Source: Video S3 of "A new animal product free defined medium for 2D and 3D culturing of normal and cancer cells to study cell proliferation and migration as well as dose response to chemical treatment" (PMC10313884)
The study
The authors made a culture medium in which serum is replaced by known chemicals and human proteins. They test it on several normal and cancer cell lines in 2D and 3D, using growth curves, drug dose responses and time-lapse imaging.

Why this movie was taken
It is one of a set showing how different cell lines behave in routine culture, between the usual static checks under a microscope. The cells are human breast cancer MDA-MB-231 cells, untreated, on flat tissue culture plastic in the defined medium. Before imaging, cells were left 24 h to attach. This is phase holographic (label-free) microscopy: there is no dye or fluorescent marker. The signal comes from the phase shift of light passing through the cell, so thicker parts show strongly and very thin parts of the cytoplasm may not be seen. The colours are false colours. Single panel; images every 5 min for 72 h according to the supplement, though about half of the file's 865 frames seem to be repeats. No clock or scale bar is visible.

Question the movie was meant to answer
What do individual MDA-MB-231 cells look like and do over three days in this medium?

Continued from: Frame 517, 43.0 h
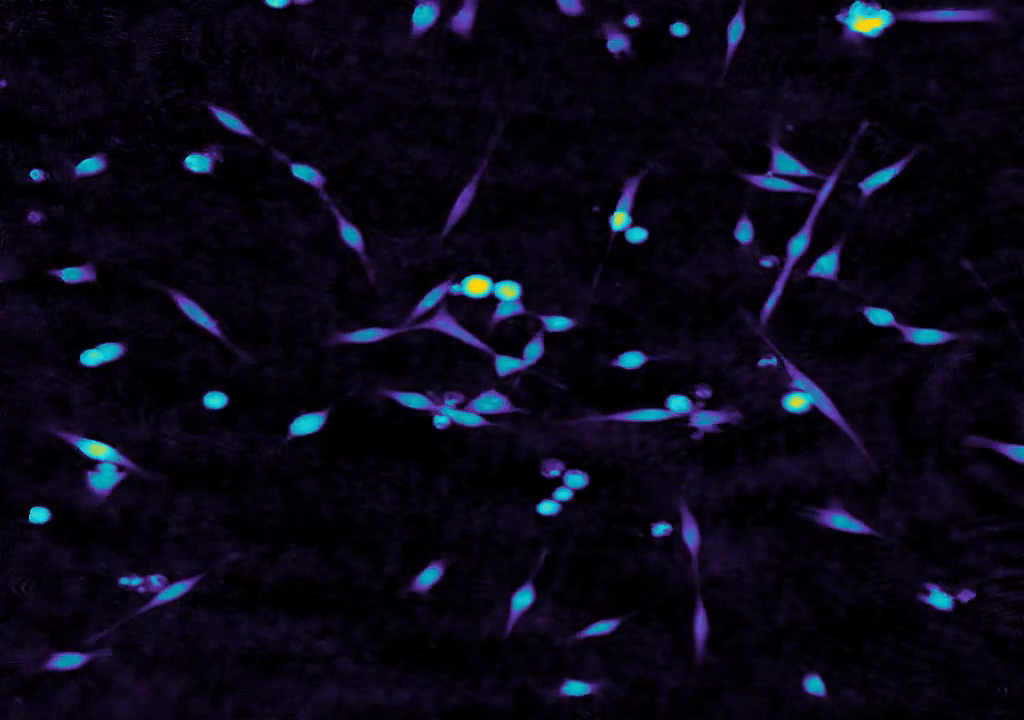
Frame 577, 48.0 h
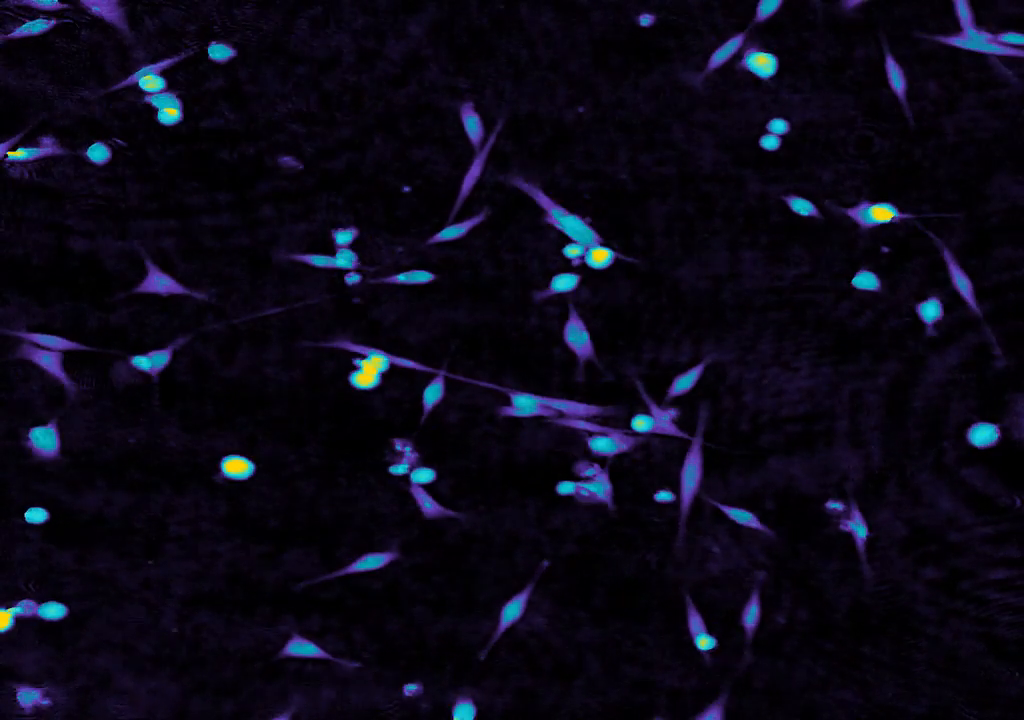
Division resumes as the blocked cells go on being carried. Toward the upper right, a tapered cell is probably the one that is round by 45.5 h and still single at 46.3 h; two smaller touching cells occupy its place by 47.2 h. That fits mitosis lasting roughly one to two hours, though the daughters are still round at 48.0 h. At the centre, a two-lobed body lies along a spindle at 46.3 h, is two compact cells at 47.2 h and is replaced by flattened cells at 48.0 h, probably a division with prompt readhesion.

Central spindles meanwhile line up into a long tip-to-tip strand, perhaps guided by contact with one another. The thickest round cell and its companions shift along it without spreading, consistent with passive transport.

Below centre, the row of compact cells breaks up: some join crawling cells to the left, while grainy remnants end up on a flattened cell, so living cells gather dead ones. At the left, a very thick round cell appears by 48.0 h, possibly entering mitosis.

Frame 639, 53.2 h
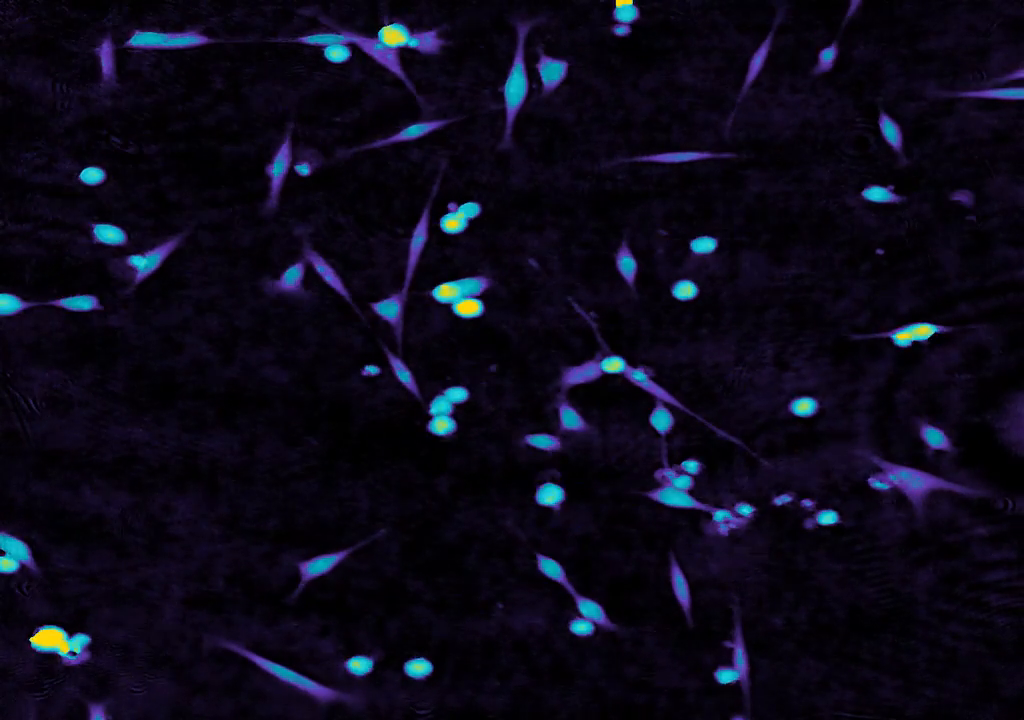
Division keeps its ordinary pace while contacts between migrating cells turn over. At the lower left, a broad spindle at 49.8 h is round by 50.6 h and gives way to two small touching cells by 51.4 h. One or both are flattening by 52.3 h, fitting mitosis followed by readhesion. Toward the upper right, the compact pair from the last interval is replaced by a triangle and a spindle by 49.8 h, which strengthens that division reading.

The very thick cell at the left is probably the one that tapers by 48.8 h without splitting, so my suggestion of mitotic entry now looks weak; partial loss of adhesion fits better.

The central strand thins into beads joined by fine links, then breaks apart by 53.2 h, so its tip contacts were transient, as expected for cells with little E-cadherin. Thick round cells, probably including the blocked ones, leave it and gather beside other spindles, still unspread. Below centre, a thick cell sheds its grainy remnants by 50.6 h, while a flattened neighbour still carries others.

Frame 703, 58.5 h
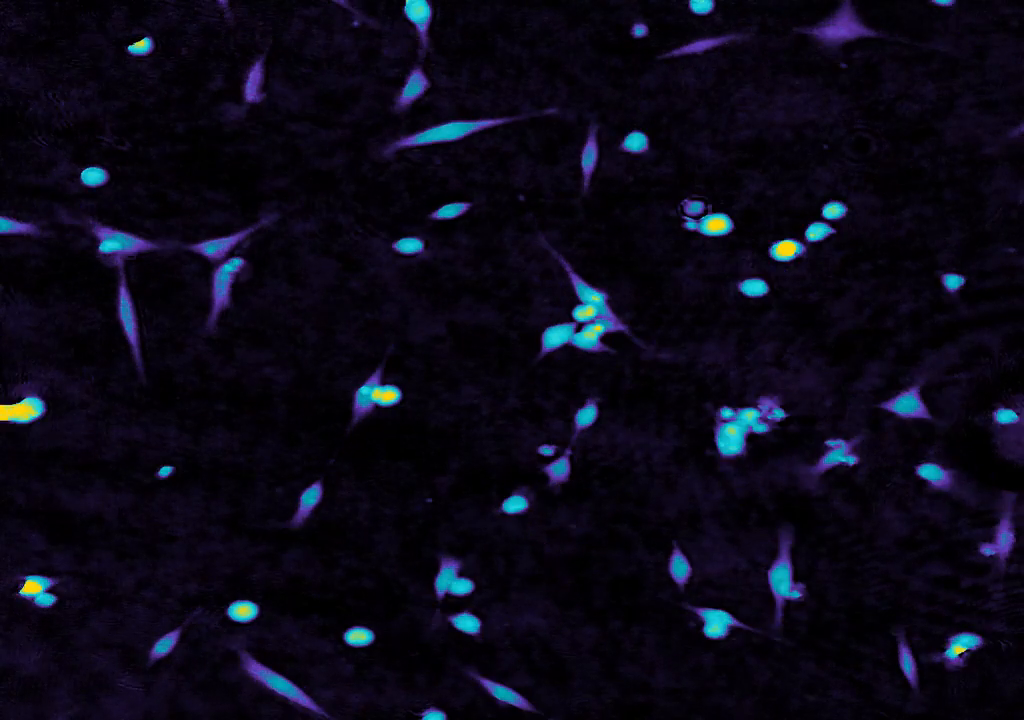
Pickup and towing of loosely attached cells dominates this interval, and I see no clear completed division. In the close-up, a round cell sits almost still until 54.9 h, when crawling spindles reach it. It pairs with a flattened neighbour, probably rides a spindle by 56.8 h, and by 58.5 h appears to have joined the cells around the central long spindle. Its onset of movement at contact supports passive transport through weak adhesions. The very thick round pair, probably the long-blocked cells, is carried more than six cell diameters rightward between about 54.7 and 58.5 h, with a thin spread cell showing at its edge on the way. Its two members stay in contact and unspread; the thicker one only seems absent at 58.5 h, because the phase signal of so thick a cell drops out for one image.

The central spindle shortens from its lower end after 54.1 h while carrying a round cell, consistent with rear detachment and myosin-driven retraction.

Not every compact cell is blocked: one to the right, round through 54.9 h, gives way to a spindle by 55.8 h and a longer one by 56.8 h, so adhesion and polarity can still return quickly. Below it, scattered remnants gather into a moving clump, probably pulled along by living cells.

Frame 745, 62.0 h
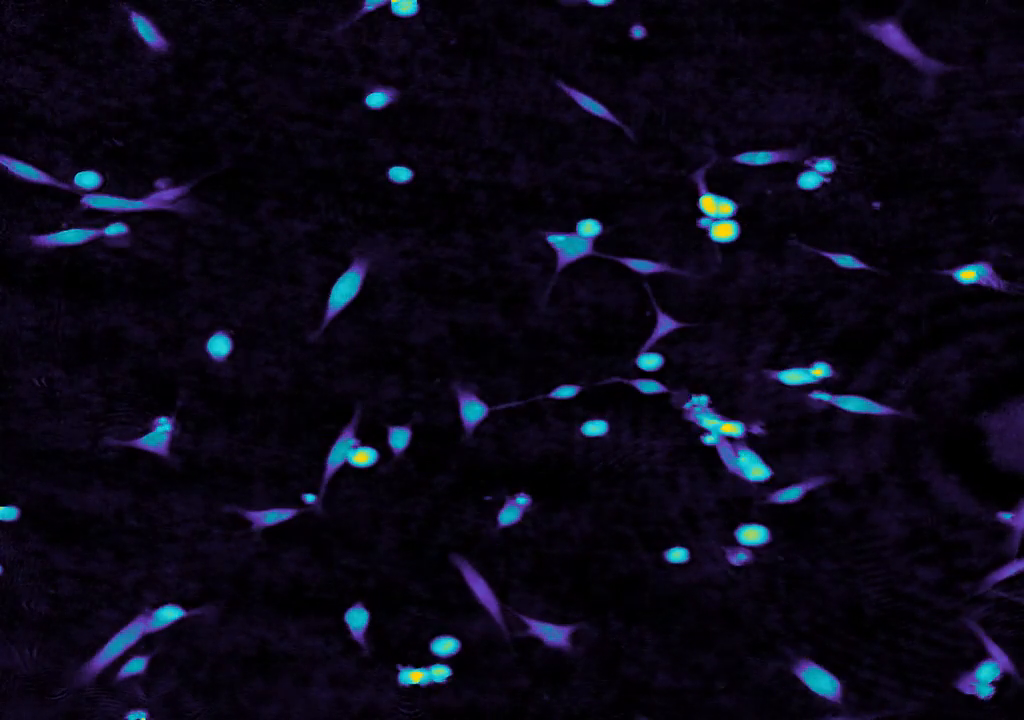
Contacts between crawling and weakly attached cells are remade within hours. In the close-up, the central cluster opens from 59.1 h; by 62.0 h it has given way to separate spindles and triangles, some still carrying round cells. Below it, cells draw out long, fine connections, probably tethers or retraction fibres stretched as neighbours crawl apart.

Readhesion remains fast in viable cells. A compact cell below the cluster is a spindle by 59.1 h. The thick body in the remnant clump gives way to a broad flattened cell, which leaves as a spindle by 59.7 h, while other elongated cells keep dragging the debris. This strengthens the view that living cells move the clump.

Division continues but slowly. At the lower left, a cell already round for some three hours cleaves at 60.2 h into two equal compact cells; a flattened neighbour moves against them by 60.7 h, and they have not visibly spread by 61.3 h.

One member of the thick round pair looks two-lobed from 59.7 h and still does at 62.0 h, unspread, while a flattened cell extends beneath it from 60.7 h. Late or incomplete cleavage is possible, so "blocked" may be too simple, but overlapping cells would look similar.

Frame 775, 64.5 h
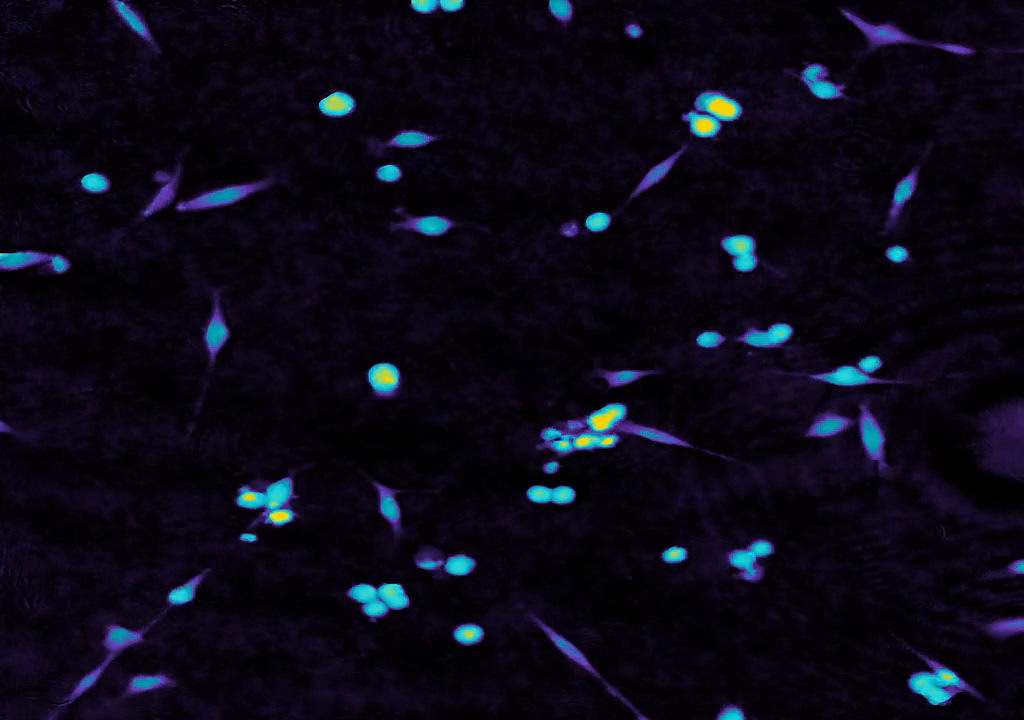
Several spread cells let go and round up here, possibly for mitosis. Left of centre, a spindle still elongated at 63.7 h is round and thick by 64.1 h; at the upper left, a spread cell does the same and is fully round by 64.5 h. Loosened integrin adhesions and cortical myosin tension would produce this within half an hour, but neither cell has divided, so plain detachment remains equally possible.

In the close-up, a spread cell contracts into an oval at 62.8 h, slides along the spindle beside it, and the two overlap as one very thick body at 63.3 h before parting into two compact cells by 64.5 h. Two cells go in and two come out, so this is overlap, not division. In serum culture, too, MDA-MB-231 cells have been seen to overlap vertically (PMC4049640).

The long-blocked pair is carried by a flattened cell beneath it and remains unspread. Its two-lobed member looks like a single oval from 62.4 h, which weakens the late-cleavage reading and favours overlap with the flattened cell. The remnant clump moves left and tightens, probably pulled by attached spindles.

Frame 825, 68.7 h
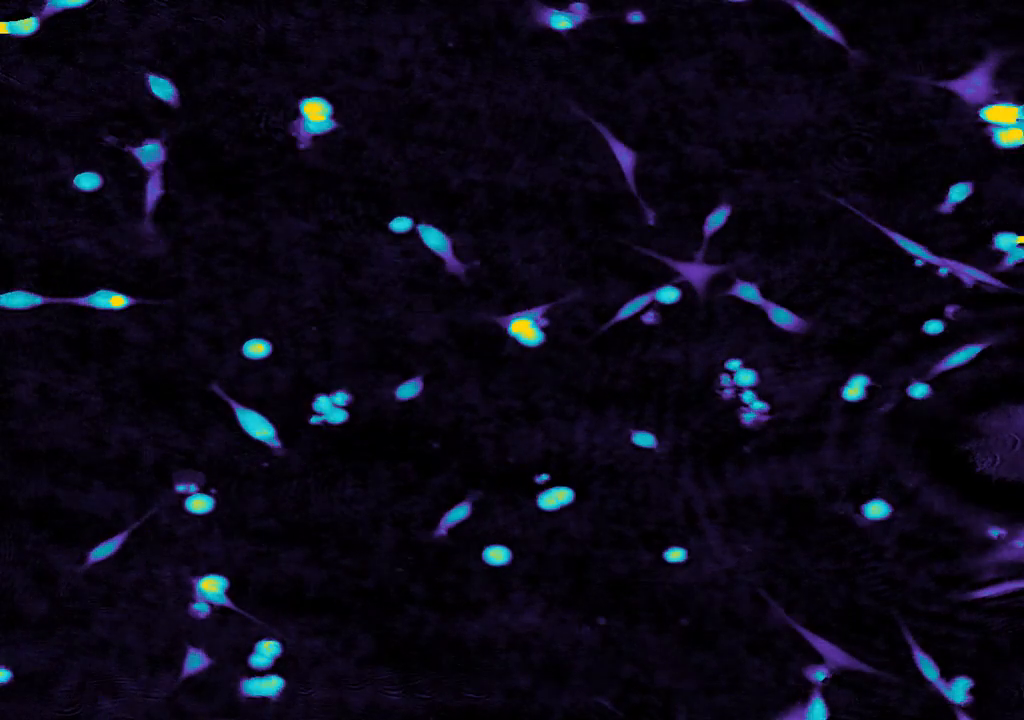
Rounding without division and rapid readhesion dominate, with one probable late cleavage. The cell rounded left of centre since 64 h grows short processes by 65.2 h, leaves as a thick spindle by 66.0 h and is very long by 67.3 h, so it let go and gripped again without dividing. The upper-left one stays single and round; its second lobe at 68.7 h is a crawling neighbour that reaches it at about 68.5 h. Another spindle at the left rounds by 66.6 h, lengthens by 67.2 h and is round again by 68.0 h, consistent with contraction outpulling weak adhesions or with an uncertain approach to mitosis. Beside the respread spindle, a debris-laden cell, round since about 66 h, gives way at 67.7 h to two similar compact bodies, probably daughters, still unspread at 68.7 h.

Right of centre, a compact pair probably gives way to a broad, star-shaped cell and a spindle by 65.9 h; the star remains spread on several processes, so strong adhesion is attainable. A touching pair below the centre stays unspread.

The remnant clump splits: thick cells stay with spindles while debris moves right, then stalls, perhaps after losing its tow. The long-blocked pair reaches the right edge against a flattened cell, still unspread.

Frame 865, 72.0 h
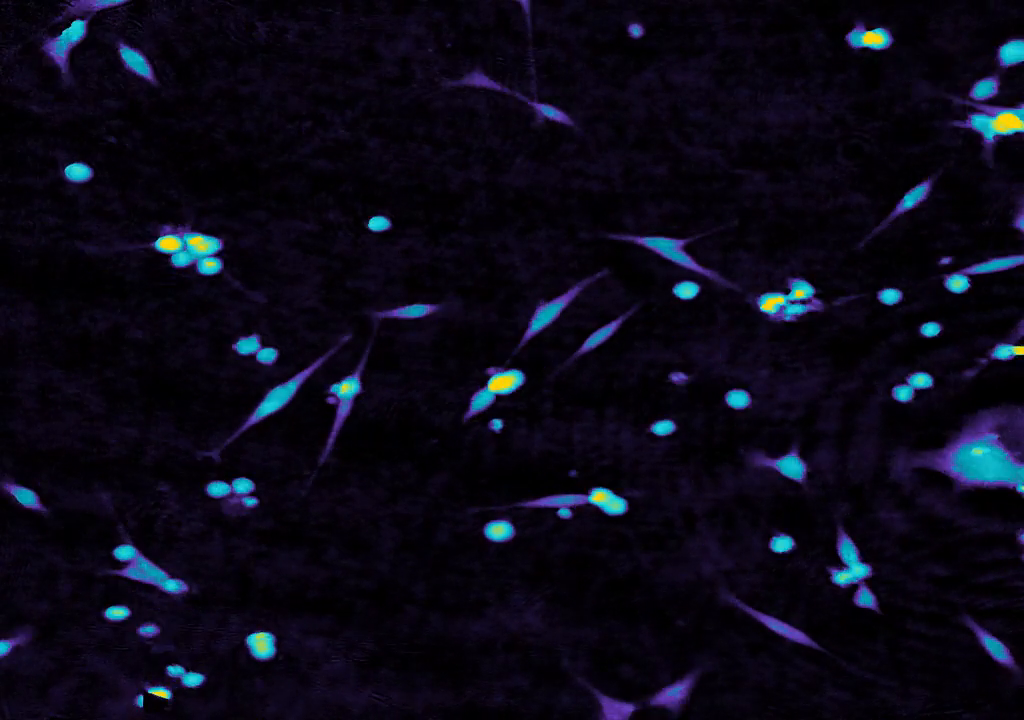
Mitosis still completes at the end of the third day, but late. At the left, two single round cells are each replaced by two smaller compact cells, one by 71.7 h and the other by 72.0 h. They had been round for about four hours, since roughly 67.3 and 68.0 h; the second is the spindle that had rounded, lengthened and rounded again before that. Delayed mitosis would explain this, though detachment before mitotic entry would look the same. Respreading is not yet visible.

Rounding stays reversible too. In the close-up, a round cell is a spindle by 69.2 h, round again at 71.4 h and triangular at 72.0 h, as expected if integrin grip and myosin tension are finely balanced.

The stalled debris moves again by 69.2 h, when spindles reach it, supporting loss of its tow. Below the centre, a spindle likewise reaches the unspread pair and carries it along.

A broad giant body enters from the right, with a wide, thin margin and small bodies on it. It moves as one unit, so it is probably a single, perhaps polyploid, cell. Thus crawling, division and failed readhesion coexist to 72 h.

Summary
MDA-MB-231 cells alternate between gripping the plastic and letting go. Spread cells crawl as spindles or triangles, presumably through actin protrusion, integrin grip and myosin-driven rear retraction, and contact one another only transiently. Dividing cells round up, split and rebuild adhesion. Clear examples come at about 5–8 h, 10–11 h, 34–36 h and 50–52 h. Division becomes rarer: I can recognise at least 14 cleavages in the first day, 8 in the second and 5 in the third, although clumps may hide some. In the first ten hours rounding mostly lasts half an hour to two hours and most daughters respread within about two; the last four cleavages follow roughly one and a half to four hours of rounding, and their daughters are not seen to respread.

Rounding does not always mean mitosis. Some cells round and re-elongate without dividing, as if contractility briefly beats adhesion, notably at 64–66 h. Others stay thick and round for many hours and move mainly when crawling neighbours reach them, notably at 36–40 h and 54–58 h. Some compact cells become ragged or faint, probably dying, and living cells drag the remnants. Crawling, division and failed readhesion thus coexist for three days, and the culture stays sparse.

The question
The movie answers partly. Individual cells are mostly elongated and motile with loose contacts, alongside compact round cells (0.0, 39.7 and 72.0 h). They crawl, divide, respread, detach and sometimes probably die; the 33.2–36.0 h frames show division with readhesion best. The medium therefore supports these behaviours in at least some cells.

The movie cannot give each round cell's state: without markers, mitosis, weak adhesion and death can look alike, and thin cytoplasm may be missed. The thickest cells even lose their signal for single images. Long fates are uncertain because cells overlap and cross the field edges. Without a serum control, it cannot say which behaviours come from the medium.

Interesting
1. Despite at least 27 divisions, cells cover about 6–7% of the field at both ends, while the optically thick part of that area nearly doubles. In the same medium, the JIMT-1 movie of this study goes from about 17% to 58% cover, so the medium can support filling of a field. Slowing of the cycle, death, detachment or emigration could balance division here. I am fairly sure of the pattern, not the cause. Lineage tracking over larger fields, with a death dye and a serum control, would test it.

2. Long-rounded cells keep their thickness and are carried by crawlers, and one round for six hours still divided and respread (28–36 h). Weak integrin adhesion would explain this, but mitotic delay or slow death could too. In another serum-free medium, used with a Geltrex coat, MDA-MB-231 cells performed as in serum (PMC6463163), so missing matrix is worth testing. I am fairly sure of the towing, unsure of the state. A DNA dye, phospho-histone H3, a viability dye and plating on fibronectin or collagen would separate these.

3. Giant bodies appear at about 28 h and 72.0 h, the latter with a broad thin margin. Each is probably one large cell, perhaps polyploid after failed cytokinesis, but fusion or overlap remains possible. I am unsure of its origin. Nuclear and membrane labels with backward tracking would decide.

